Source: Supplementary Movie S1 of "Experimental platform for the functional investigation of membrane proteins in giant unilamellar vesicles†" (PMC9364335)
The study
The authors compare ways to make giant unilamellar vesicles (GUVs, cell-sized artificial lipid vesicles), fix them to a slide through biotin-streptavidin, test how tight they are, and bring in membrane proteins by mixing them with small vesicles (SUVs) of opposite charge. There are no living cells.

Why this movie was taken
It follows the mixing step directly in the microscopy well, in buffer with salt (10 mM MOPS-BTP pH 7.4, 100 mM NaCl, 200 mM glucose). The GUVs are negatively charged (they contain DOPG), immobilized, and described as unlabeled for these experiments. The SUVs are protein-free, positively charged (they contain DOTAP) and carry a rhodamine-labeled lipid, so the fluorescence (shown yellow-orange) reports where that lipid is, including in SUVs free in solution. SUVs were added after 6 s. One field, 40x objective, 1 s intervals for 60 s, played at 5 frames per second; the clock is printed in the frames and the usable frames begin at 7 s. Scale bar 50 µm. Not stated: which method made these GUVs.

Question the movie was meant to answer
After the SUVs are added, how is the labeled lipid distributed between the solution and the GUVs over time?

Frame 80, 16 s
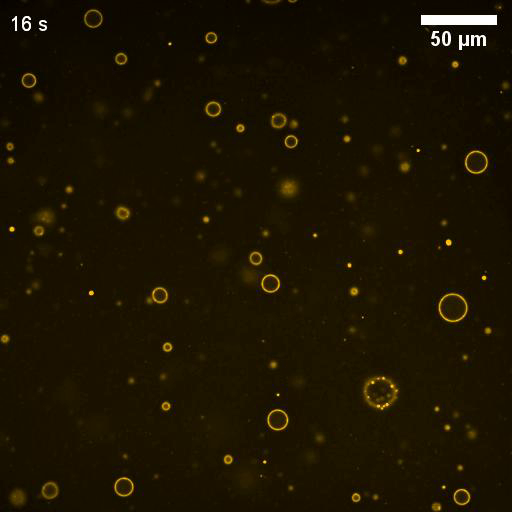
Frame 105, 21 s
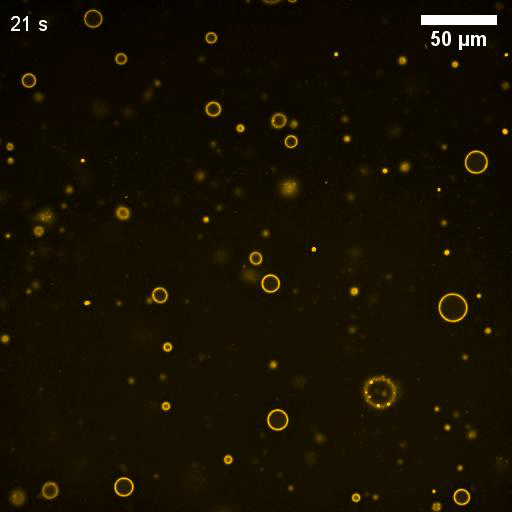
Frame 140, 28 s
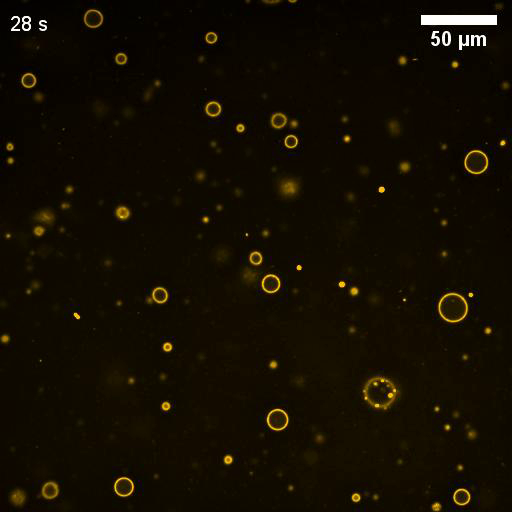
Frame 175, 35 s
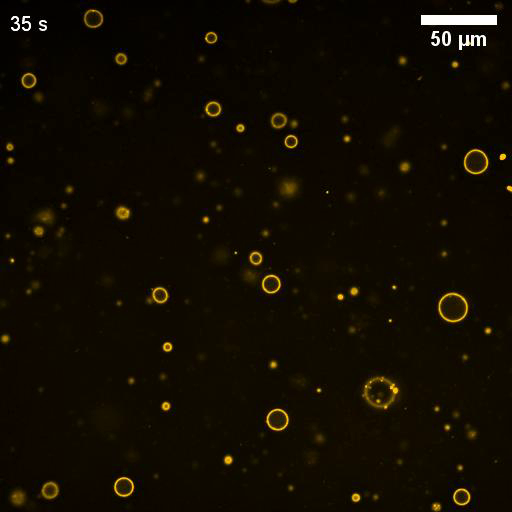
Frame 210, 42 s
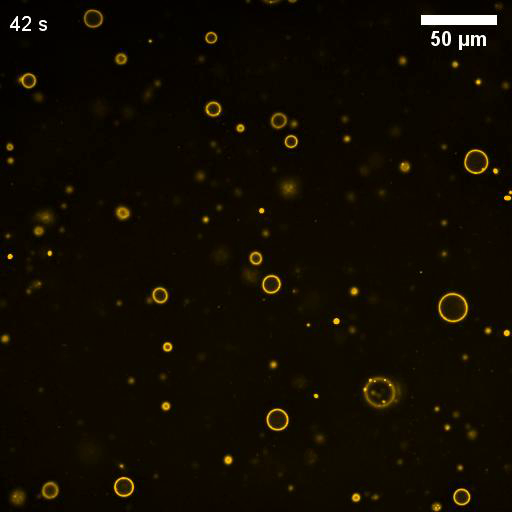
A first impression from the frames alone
Drifting aggregates slow down, stop at a point and then dim, as if landing on the slide. At least three aggregates follow the same sequence. One drifts from about 13 s, slows, dims between 26 and 28 s, and a dim spot then stays at its stopping place until 60 s. No spot was visible there at 8-10 s. A second stops around 28-29 s, dims by 34 s, and a dim blurred spot remains at that place to the end. A third slows through the 40s, barely moves after about 50 s and blurs by 60 s. This changes two readings in my notes. Part of the slowing I assigned to dying flow may be aggregates nearing the surface, where drag slows the fluid. And although aggregates are rarely kept by GUVs, some do seem to be kept by something below or above the focal plane, most likely the coated slide. Some dim immobile spots that I took for small GUVs could then be landed aggregates. The landing itself is inferred, because the movie has no depth information.

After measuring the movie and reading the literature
Drifting lipid clumps dim, stop and stay put
After fluorescent positively charged vesicles are added, eight bright drifting lipid clumps in this one movie dim and become locked at points that were dark before, most likely because they sink out of the imaged slice and stick to the coated slide.

What cannot be tested comes first: there is one movie, one plane and no slide without GUVs, so depth and the surface that holds the clumps are inferred.

When positively charged, rhodamine-labelled SUVs are mixed with negative GUVs in salt, bright clumps of labelled lipid drift through the field. The first reader saw three slow, stop, dim and remain. The core of this is right. Eight clumps end as fixed spots between about 16 and 36 s, and a ninth is fading as the movie ends. Seven of the eight are followed without a gap; the eighth is linked by position and timing. Of 24 automatic track fragments, seven end in a completed arrest and sixteen do not. The clearest loses more than half of its clipped signal between 26 and 27 s and then stays within a few hundredths of a pixel. All eight sites were at background before, and afterwards were about ten or more times the 99th percentile of empty places.

Three parts of the account change. Slowing is real, but every clump shares it: net drift falls about threefold over the movie, and clumps about to stop are not consistently slower than others. Drag near the slide is therefore not shown. Second, four clumps start to dim 2-3 µm before their resting point and the rest do both within about a second, so they do not stop and then dim. Third, landed clumps are only about 7-11% of the fixed spots counted.

Dimming fits loss of focus in a spinning-disk confocal. Seven of eight landed spots have a stronger halo than typical moving clumps, similar to other fixed spots, and one moving clump dims and brightens again. Against this, one landed spot has no clear halo, saturation weakens the comparison, core widths are narrower than most fixed spots, and two spots brighten after arrest. Sticking to the coated slide is the best explanation at about 80%. Capture by an unseen lipid patch, or partial rupture on contact, remain possible.

The paper uses the movie only to show rapid fusion and plots GUV intensity; Figs 1, 2, 4 and S12-S16 neither follow a clump nor show its depth. Vesicles arriving as new fixed spots on glass are well known, and slides are passivated against it. What is left is a small, ordinary new case and a caution: some added lipid probably ends on the slide.

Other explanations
1. Capture by a small GUV or lipid patch too weakly labelled to see (about 10%). For: E and J brighten after arrest. Against: most of the 106 other fixed spots are already labelled by 10-12 s, and the 8 sites are at background.
2. Contact with the surface followed by rupture or lipid loss rather than defocus (about 7% as main cause). For: A and Fb drop within 1 s to 44% and about 59% of clipped signal. Against: no spreading ring or patch seen; untested otherwise because of saturation.
3. Dying flow alone (<2%): net drift does fall about threefold, so flow does fade, but other clumps keep moving while these are fixed to a few hundredths to 0.2 µm.
4. Focus drift, bleaching or repeated frames (<1%): the 13-px control GUV keeps its radius and is flat after 26 s, though two other GUVs change radius by 0-1 px and one rises to 42 s; arrests are spread over 20 s. Bleaching may explain the later slow fall (late/mid 0.67-0.90 in 5 of 8; controls median 0.87).
5. A clump passes over an old dim spot and leaves (<1%): dark baseline in 8 of 8.

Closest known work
Nearest: PMC11869362 (opened): single POPC vesicles adsorb on glass and are counted as new fixed spots by TIRF. Same: free vesicles become fixed points on a surface. Differs: neutral ~118 nm vesicles, bare silica, no clumps, no GUVs. What is left as new is only the setting: cationic clumps during charge-mediated GUV fusion on a biotin-BSA/streptavidin slide.
PMC11903852 (opened): DOTAP proteoliposomes added to DOPG GUVs; label localised to adhering liposomes. Adhesion to GUVs, not to the slide.
PMC9536078 (opened): DOTAP SUV-GUV fusion, possible adsorbed SUVs on GUVs; no slide landing in passages read.
PMC8982331 (opened): PEG passivation to prevent nonspecific interactions with vesicles.
PMC2680641 (abstract only): liposome adsorption and rupture on silica.
PMC1302412 could not be opened.

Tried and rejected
Surface drag before arrest: not shown; later-arrested clumps are not consistently slower than others. My first reading that there was no general slowing was wrong: it used one-second steps, dominated by jitter, and the 4-s net drift shows slowing in all clumps. Many immobile spots being landed clumps: only 8 new ones. Raw-aperture baseline: unusable for faint spots because passing clumps give sd 163-270, replaced by a median spot filter. Candidate (236,8) was an x/y swap. Clump B, right of the largest GUV, vanishes at about 32 s and leaves no fixed spot.

